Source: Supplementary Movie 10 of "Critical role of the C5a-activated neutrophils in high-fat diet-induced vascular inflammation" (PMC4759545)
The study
The authors feed mice a high-fat diet or normal chow, film leukocytes in the femoral artery of the living, anaesthetised animal by intravital fluorescence microscopy, and test which blood cells and signals are involved.

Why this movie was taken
It is the control for a neutrophil-depletion experiment (Movie 9, anti-Ly-6G antibody 1A8). A wild-type C57BL/6 male, on high-fat diet from 7 weeks of age, was given control IgG on diet days 22 and 24 and filmed on day 28. Rhodamine 6G, a fluorescent dye that labels circulating leukocytes, was injected into the right femoral vein; the left femoral artery was viewed at the level of the epigastric branch with a 20× water-immersion objective. Single greyscale panel, no clock or scale bar. The methods give 1 min at 5 frames per second, but this file has 60 frames, so its real frame interval is uncertain.

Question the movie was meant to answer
How do labelled leukocytes behave at the femoral artery surface in a high-fat-diet mouse given the control antibody, for comparison with a neutrophil-depleted mouse?

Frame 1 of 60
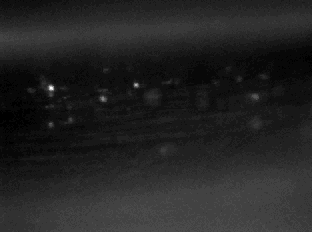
The femoral artery carries leukocytes past its endothelium at high shear, and a healthy arterial lining normally holds few of them. In other inflamed vessels, endothelial selectins catch leukocytes and let them roll, then chemokines activate integrins that bind ICAM-1 or VCAM-1 and arrest them. The experiment asks whether four weeks of high-fat diet brings leukocytes to this wall, and how much of that depends on neutrophils. Control IgG should leave neutrophils in the blood, so this animal gives the undepleted reference.

Leukocytes already lie along the artery: roughly a dozen or more rhodamine 6G-labelled spots of differing brightness are scattered within the dark vessel band, between paler bands that are probably surrounding tissue. The compact, round cells moved little during the exposure, so they are candidates for slow rolling or firm adhesion, though one frame cannot separate these or prove wall contact. Faint short dashes along the vessel axis may be faster cells, and fine parallel lines probably reflect flow streaks or wall structure. The large hazy discs are probably cells out of focus on the curved wall. Rhodamine 6G accumulates in mitochondria and does not distinguish neutrophils from monocytes, and it can also label platelets, so cell type remains open.

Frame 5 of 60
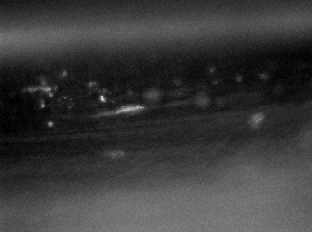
The artery wall is now holding leukocytes in different states of capture. Several keep their place through all five frames, including the lower cell at the left end of the vessel, the cell to its right and two dimmer ones at the far end, which fits firm, probably integrin-mediated adhesion. Near the upper edge, small dim cells instead advance leftward in modest steps from frame to frame. That looks like rolling, in which selectin bonds break at the rear as new ones form in front, and it suggests flow runs leftward.

Holding is also reversible: the brightest cell stays put until frame 4, then a streak ends at its position in frame 5, so it probably detached and was swept downstream, although a passing cell could add to the smear. The long bright streak at mid-vessel is likely another leukocyte moving fast during the exposure. The whole frame brightens, tissue included, so this is not evidence of recruitment.

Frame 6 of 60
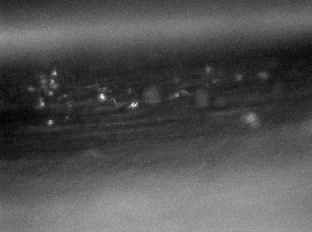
The artery wall keeps a resident set of leukocytes while others travel along it at different speeds. The lower cell at the left end, the bright cell to its right and two dim cells at the far end hold their places, which supports firm adhesion under flow. By contrast, one small cell near the upper edge steps left by more than a cell diameter and another by about one or less, consistent with rolling. Near the right end, a brighter cell that came in from upstream in frames 3 and 4 now slides over a dimmer one that stays put. A faint cell near the lower wall, slow through frame 4, now covers several diameters per frame, so it is probably only loosely held.

A bright, hooked cell now sits along the path of the previous mid-vessel streak. It could be that leukocyte slowed by a tether or a new arrival; one frame cannot show arrest, and the hook may reflect arterial pulsation during exposure. The brightest early cell has not returned: only much fainter compact cells lie around its old place, although the whole view is brighter, so detachment remains the best reading of frame 5.

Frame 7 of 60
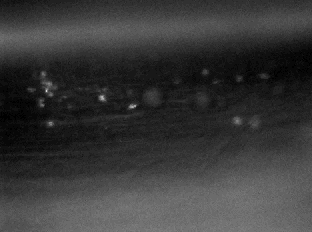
Leukocytes at the artery wall keep moving by different degrees of attachment, so capture is not all-or-none. The bright cell at mid-vessel that was hooked in frame 6 stays almost in place and is now compact, which favours a newly slowed or arrested cell, though two frames cannot prove integrin-mediated adhesion. The other adherent cells also hold, apart from a small shift shared with their neighbours that suggests wall motion.

Rolling varies between cells. Near the upper edge, the left-hand cell probably advances more than a cell diameter, while the one farther right creeps less than a diameter. Such differences could reflect changing numbers of selectin bonds. Near the right end, the brighter roller has moved clear of the dimmer cell it overlapped, which keeps its place, so bonds on neighbouring cells differ. Two small cells have vanished, and a long faint streak marks a fast, probably unattached cell. The general dimming includes tissue, so it does not indicate cell loss.

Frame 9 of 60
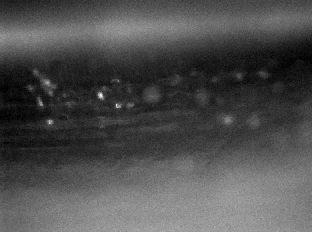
Shear is testing the mid-vessel leukocyte's bonds, and its arrest now looks temporary. It holds through frame 8, but by frame 9 a dim spot occupies its old place and a compact bright cell sits a few cell diameters downstream. Most simply, its bonds failed and it was caught again, or the spot was two overlapping cells and one left, so my earlier lean toward firm arrest was probably too strong.

Rolling continues at uneven speeds. The brighter of the pair near the right end separates steadily from its dimmer neighbour, which stays adherent. The hooked, two-lobed outline in frame 8 is most simply this same roller jolted during the exposure, since no separate cell lies there before or after. The upper-edge roller takes a longer step in frame 9 than in frame 8.

The lower-left cell, the bright cell to its right and the two far upper cells keep their places, apart from a small shared wall shift, which strengthens the case for firm adhesion. Several streaks show rapid traffic past them.

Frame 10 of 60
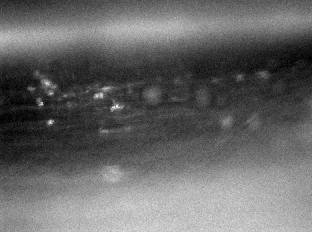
The artery keeps catching and losing leukocytes beside a stable adherent group. At mid-vessel, the dim cell left at the earlier stopping place has gone, while the bright cell just downstream is now wider and jagged. The dim cell may have rolled up against it or washed away; either would mean another short-lived hold. Similar jagged or hooked outlines on neighbouring cells point to wall pulsation during exposure.

The brighter cell of the pair near the right end barely advances and its neighbour stays put. This pause fits stop-and-go rolling, probably as more bonds share the load. The lower-left cell and the two far upper cells still hold.

A large hazy cell lies toward the lower wall. It is probably the faint disc that moved by less than its own width between frames 8 and 9, now carried several diameters downstream in one step, so whatever hold it had was loose. Fresh streaks below mid-vessel and along the upper side mark fast, probably unattached cells.

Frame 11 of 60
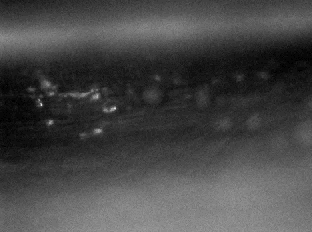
The artery wall probably slows another passing leukocyte while failing to keep one nearer the lower wall. A compact cell now lies just beyond the downstream end of the streak seen below mid-vessel in frame 10, with a dimmer one ahead of it. If it is the same cell, new bonds have braked it, and my reading of that streak as unattached was too firm; a fresh arrival is also possible. The large hazy cell near the lower wall has vanished, so its round shape did not mean lasting contact.

The mid-vessel cell advances about one diameter with two bright lobes, either two neighbouring cells or one caught moving, which fits rolling more than arrest. The brighter cell of the right-hand pair creeps on again by less than a diameter. A new streak runs downstream from the upper cluster and may be a detached or passing cell. The bright cell to the right of the lower-left one now slips by nearly a diameter, so its bonds are starting to yield, while the lower-left and far upper cells still hold; the dimming includes tissue.

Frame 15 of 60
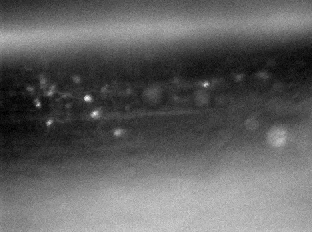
Rolling leukocytes are gaining and losing grip as they travel downstream. The brighter cell of the right-hand pair leaves its adherent neighbour and probably becomes the small cell now below mid-vessel: it takes three long steps of several cell diameters, then slows to less than one by frame 15. This could be more bonds sharing the load, but two slow frames do not show arrest. The low cell I thought was being braked in frame 11 moves on and is gone by frame 13, so that hold was brief at most.

The mid-vessel cell creeps downstream as one compact body, favouring slow rolling by a single cell over two neighbours. The bright cell just above it also drifts about a diameter, so it is not firmly fixed. The lower-left and far upper cells do hold. A defocused cell enters from upstream in moderate steps, consistent with rolling, while a bright upper-side cell appears only in frame 15, too briefly to judge capture.

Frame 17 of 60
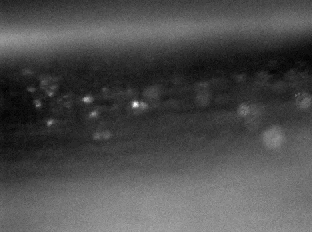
Leukocytes at the artery wall now slow, pause and creep to different degrees, as expected if shear keeps breaking bonds while others form. The roller below mid-vessel was not arresting in frame 15: it advances about one diameter in each of the next two frames. A second lobe follows at constant spacing, so it may be two cells rolling in tandem, or one cell jerking forward during the exposure.

The mid-vessel cell and the bright one above it barely move, suggesting their bonds are holding for now. The large defocused cell that rolled in from upstream has also slowed to a fraction of a diameter per frame, and another has entered behind it with a similarly small shift.

The bright upper-side cell is gone by frame 16, so it was not firmly captured there. A compact bright cell appears farther downstream in frame 17, possibly the same cell retethered or a new arrival. The lower-left cell and far upper pair hold; the dimming includes tissue.

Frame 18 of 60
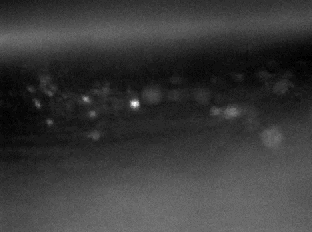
Bonds to the artery wall now seem to brake one leukocyte while another keeps moving. The bright cell that appeared in frame 17 stays in place, so it was slowed there rather than simply passing, though two frames cannot show firm arrest. Its dim companion is no longer separate: it may have been carried away, or have rolled up against the bright cell, which looks rounder.

Farther upstream, the compact cell beside the dim adherent one has left its place, and two lobes now lie downstream, roughly one and two or more diameters away. It probably rolled forward, smeared by a jerk during the exposure, or was joined by a second cell. The defocused cell at the upstream edge is also gone, and a hazy cell higher up may or may not be the same one.

The roller below mid-vessel steps on by about a diameter or less as mainly one body, weakening my tandem-cell reading. The large defocused cell near the lower wall creeps, and the lower-left cell holds. The dimming includes tissue.

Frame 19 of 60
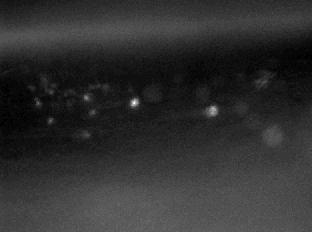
Shear and bond formation are moving one leukocyte along the artery wall in jerks. The two downstream lobes of frame 18 give way to one bright, compact cell beside the position of the leading lobe. This favours a single cell that lurched forward during the earlier exposure and then paused, as when trailing bonds break and new ones catch. A dimmer shoulder on its downstream side means two overlapping cells remain possible.

The bright cell caught in frame 17 holds for a third frame, making a sustained pause more likely, though not yet proving firm arrest. The roller below mid-vessel advances about another diameter, with a smear ahead of it. Near the upstream end, a hazy cell probably steps about one diameter downstream, consistent with rolling.

The large defocused cell near the lower wall shows no clear progress beyond a slight shift shared with the lower-left adherent cell, but one frame cannot separate a halt from very slow creep. General dimming again includes tissue.

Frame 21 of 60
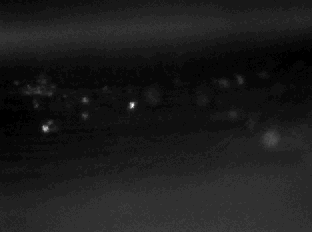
Shear breaks the hold of the leukocyte that had lurched and paused upstream: its place is empty by frame 20, so that stop was transient. Two cells with upstream tails appear near the lower-left adherent cell. The leading one probably becomes the bright, compact cell beside it in frame 21, having moved only a diameter or two, which suggests new bonds are braking it. Whether it is the released cell or a new arrival is unclear.

The cell caught in frame 17 has slipped about half a diameter downstream since then, while the lower-left and far upper cells have not, so its bonds are yielding slowly rather than locked. The mid-vessel cell slips about one diameter past its steadier neighbour above. The roller low in the vessel takes a longer step, then vanishes.

Hazy cells on the upper side roll in from upstream at uneven speeds. Just ahead of the dim adherent cell of the right-hand pair, another hazy cell creeps on by about a diameter while the adherent one stays, so the two differ in grip. Overall dimming includes tissue.

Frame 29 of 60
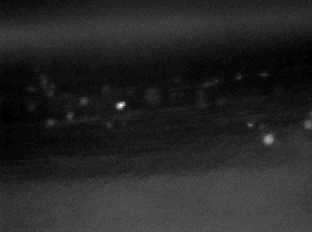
Shear is now dislodging a leukocyte that had only been slipping. The bright cell caught in frame 17 keeps nearly the same place through frame 24, then shows a dim second image one diameter downstream in frame 25, exactly where it sits in frame 26. That suggests a single cell lurched during the exposure, as if loaded bonds failed and new ones caught it; it then creeps only slightly. In flow chambers, the break of one load-bearing tether makes a rolling neutrophil jump forward in this way (PMC4928115), though cell type and bonds are unknown here.

The dim lower-left adherent cell remains while brighter cells pass it. The one being braked in frame 21 steps on and is gone by frame 24, when another arrives as a long smear, slows to a compact cell, overlaps the adherent cell and leaves by frame 28. The mid-vessel cell creeps downstream; its upper neighbour holds.

The large cell near the lower wall edges downstream by only about a quarter of its width, so it is creeping very slowly rather than locked. Its sharpening is probably a focus shift, since downstream cells blur. Long streaks in frame 28 indicate fast, unattached traffic, and another slow cell appears at the upstream edge.

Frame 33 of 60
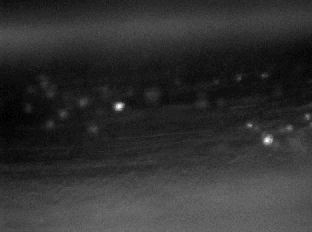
Shear and bond turnover carry several leukocytes slowly along the artery wall while others beside them hold, so adhesion varies from cell to cell. The slow cell at the upstream edge creeps by a fraction of a diameter per frame, then a dim image appears just over one diameter ahead of it in frame 32, close to where it sits alone in frame 33. Most simply, its loaded bonds failed during that exposure and new ones caught it, a lurch like the one in frames 25 and 26. A second cell behind it only creeps.

Downstream, one cell in the lower part of the group advances steadily by about half a diameter per frame, typical of rolling. Another, near the lower-left adherent cell, covers only about a diameter overall.

The large lower-wall cell barely moves over these frames, so it is well attached, though its earlier creep argues against a complete lock. The brightest downstream cell and far upper pair scarcely move. Beside that pair, a small stationary cell remains at the upstream end of the frame 29 streak, so the streak was probably a separate passing cell.

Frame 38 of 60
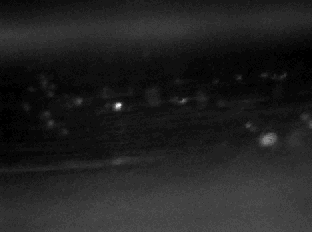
The bonds that recaught the lurching upstream leukocyte probably failed, so its stop was brief: it most likely becomes the smeared cell that passes the small, slow cell just above the large lower-wall cell in frame 34 and the short dash in frame 35, two steps of several diameters each, before fading from view by frame 37. That small cell is the dim member of the earlier right-hand pair, and it keeps its grip as the other goes by.

Adherent cells may also obstruct or help slow newcomers. A hazy trail reaches the large lower-wall cell in frame 37, and that cell looks broader and dimmer in frame 38. A second leukocyte may have come to overlap or contact it, though defocus or a passing cell could contribute.

Another leukocyte enters upstream of the far upper pair and advances by about one to two diameters per frame, consistent with rolling. Downstream, the lowest roller takes two longer steps, then nearly stops, while the one above creeps steadily toward the lower-left adherent cell. That cell and the brightest downstream cell hold. A bright hooked cell at mid-vessel is too recent to call captured.

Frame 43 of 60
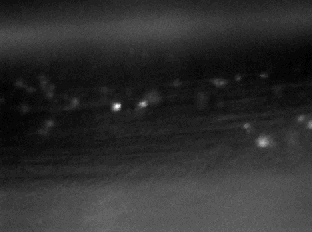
A moving leukocyte and two held ones now share the same stretch of endothelium, so local wall adhesiveness alone does not set a cell's behaviour. The roller upstream of the far upper pair advances by roughly one to two diameters per frame, briefly overlaps each adherent cell and leaves both in place. It then almost stops beside a dim stationary cell, which could reflect new bonds, a sticky patch or contact with that neighbour.

The mid-vessel hooked cell is gone by frame 39, so it was not captured. Another bright leukocyte appears farther downstream in frame 41, slips under a diameter and then barely moves, consistent with braking. The lowest downstream roller creeps past a stationary neighbour, so its near-stop was only a pause.

The large lower-wall cell is compact again from frame 39, so any second cell there made no lasting contact; pulsation smear may explain the broadening. It has edged downstream by about half its width since frame 33, while the brightest downstream cell still holds.

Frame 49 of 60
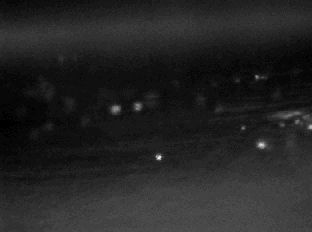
Adhesion on this artery wall keeps failing and re-forming within a few frames. The roller that had almost stopped beside the dim stationary cell stays through frame 46, then is gone in frame 47 while that neighbour remains, so its bonds, or any sticky patch, gave only a brief hold.

New captures continue. Near the lower wall, a faint smear in frame 47 probably becomes the compact bright cell that advances about one diameter by frame 49, so it is slowly rolling, not yet arrested. A dim leukocyte in the downstream group also slows to less than a diameter per frame. By contrast, a bright cell that reaches the dim adherent cells in frame 45 is gone one frame later.

The large lower-wall cell and brightest downstream cell still hold; the latter's upstream neighbour only creeps toward it. In frame 49, one far upper cell shows a bright spot about a diameter downstream, with a faint trace behind: either a lurch after bond failure or a passing cell.

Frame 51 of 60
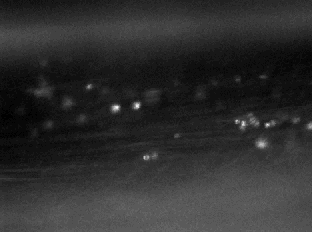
The artery wall is now slowing a group of leukocytes at once. The long streak upstream in frame 49 probably becomes the broad, lobed clump above the large lower-wall cell in frame 50, which spreads into several bright bodies by frame 51. Tethering between leukocytes, or attached platelets, could bring cells down together, but several independent rollers would look similar. The clump still moves, so this is braking rather than arrest.

In frame 51 the roller nearer the lower wall and a small cell behind the clump each show a dimmer image near the old position and a brighter one about a diameter downstream, while the firmly held cells stay single. Most simply, each weakly bonded cell paused, jumped and paused again within one exposure, as in the lurches at frames 25 and 32. A pulse of arterial shear could jolt both together, but two chance bond failures would look the same.

The far upper cell remains in place, so frame 49's bright spot was probably a passing cell.

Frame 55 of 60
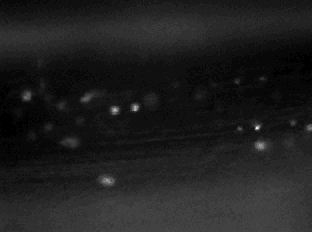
Leukocytes reach the artery wall faster than most of them are kept, so brief braking and loose travel run side by side. Downstream on the upper side, a bright cell appears by frame 52 and then covers less ground each frame, barely moving by frame 55. More bonds probably share its load, though arrest is unproven. By contrast, smeared cells near the brightest downstream pair and below it still cover several diameters between frames 54 and 55, so they are at most loosely held. A larger cell near the lower wall creeps by about a diameter in frame 54, then moves about three in frame 55.

The upstream clump spreads out and its bodies leave by frame 54, favouring separate rollers over a stable aggregate. Two slow cells remain there: the small one that followed the clump, and the dim cell that was held at this spot before it came. The lower-wall roller seen in frame 51 moves on and is gone by frame 54.

The large upstream lower-wall cell, the downstream member of the brightest pair and the far upper pair hold, while the other member of the brightest pair still inches toward its partner; the dimming includes tissue.

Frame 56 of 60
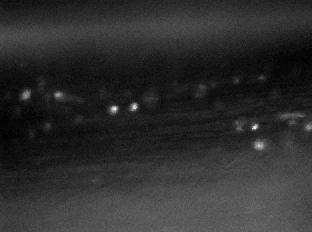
Loosely held leukocytes keep moving past firmly adherent neighbours and soon leave view. The smeared cell just downstream of the brightest pair probably becomes the bright cell about three diameters farther on, with a tail reaching back close to the old position. It covered a similar distance in the step before, so this is continued fast travel rather than a new loss of grip. The larger hazy cell below it has vanished. Near the lower wall, the large downstream cell is also gone; a much dimmer spot about one diameter ahead may be that cell moving out of focus, or another one.

Both lost cells were already covering several diameters per frame, so no shared pulse is needed to explain their disappearance. The bright downstream cell on the upper side still holds, strengthening the case for a sustained pause. The brightest pair, several dim cells near it, the large upstream lower-wall cell and the far upper pair also hold, while a streak upstream marks a fast, probably unattached cell. The overall brightening includes tissue.

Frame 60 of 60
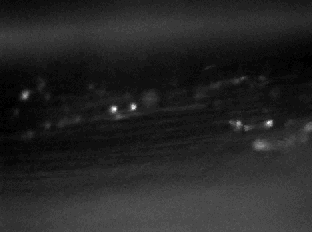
The endothelium brakes another passing leukocyte while its firmly held set stays in place. The upstream streak I called unattached in frame 56 shortens in frame 57 and probably joins the slow bodies downstream, so it was more likely being captured. Doubled images in frame 58 blur identities there, but small steps afterwards fit slow rolling. Another cell arrives behind them as a smear in frame 59 and moves about half a diameter by frame 60, suggesting new bonds, not proven arrest.

The bright cell travelling beyond the brightest pair slows to about a diameter per frame in frames 57 and 58, so new bonds probably braked it, but it is lost by frame 59. The brightest pair, the bright upper-side cell farther downstream and the large lower-wall cell hold. A hazy trail reaches the last in frame 60, and streaks pass the brightest pair and the far upper pair.

This animal therefore shows sustained adhesion, rolling and rapid traffic together. How much depends on neutrophils needs the depleted mouse, since rhodamine 6G cannot identify them.

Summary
In this artery, leukocyte behaviour depends on the balance between shear and bonds to the endothelium. In other inflamed vessels, selectins support rolling and integrins support arrest; neither was tested here. Times are frame numbers because the interval is uncertain.

From frame 1, a resident set held while others crept, rolled or streaked past, leftward with the flow. The dim lower-left cell and far upper pair kept their places to frame 60, apart from small shared shifts. Many cells that looked held in single frames were in fact creeping: the bright cell to the right of the lower-left one began to slip at frame 11 and kept moving downstream. Many captures were brief: the mid-vessel cell paused in frames 6 to 8 and then slipped, and an upstream roller that nearly stopped at frame 43 was gone by frame 47. A cell caught at frame 17 slipped slowly, lurched in frames 25 to 26 and then settled; it is the brightest downstream cell, still present at frame 60. Loosely held cells left view at frame 56, yet new ones were braking in frames 57 to 60. Adhesion persisted while its members exchanged, without a clear overall rise.

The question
In this control-IgG, high-fat-diet mouse, labelled leukocytes interact actively with the femoral artery surface. Some hold throughout (lower-left cell and far upper pair, frames 1 to 60), others creep or roll in uneven steps (frames 15 to 17, 29 to 33 and 38 to 43), many stop only briefly (frames 43 to 47), and fast cells streak past (frames 28 and 60).

The movie answers clearly that adhesion and rolling occur, but only partly how much. Defocus and pulsation limit counts and speeds, and the same laboratory has counted a cell as adherent if it did not move for 3 s (PMC3098847, PMC4732655), which cannot be applied without the true frame interval. In the matching neutrophil-depleted film, bright spots are far fewer (about 6 against 25 per frame), and about 1 against 10 keeps its place for six frames. That agrees with a neutrophil contribution, but it compares one animal with one, spots are not all proven cells, and rhodamine 6G does not identify cell type. This film alone cannot show the diet's effect.

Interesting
First, at least three hazy discs, two near mid-vessel and one below the far upper pair, keep their places across the movie while traffic passes. They could be adherent cells out of focus, or cells inside or outside the wall. Their immobility is fairly certain, their location is not; optical sectioning with a labelled endothelium would decide.

Second, some weakly held cells appear at two positions within one frame (frames 25, 32 and 51) while firm ones stay single. The image noise gives no sign that adjacent frames were blended, so jumps within the exposure are likely. On P-selectin in flow chambers, a broken tether makes a neutrophil jump forward (PMC4928115). Whether arterial pulses trigger such jumps is a guess; faster recordings synchronised to an electrocardiogram would test it.

Third, the large lower-wall cell crept downstream by about one diameter relative to the wall, mostly before frame 43, and then nearly stopped. It may be crawling or rolling very slowly. I have good confidence in the displacement and low confidence in the mechanism; blocking LFA-1, Mac-1 or P-selectin could separate them.

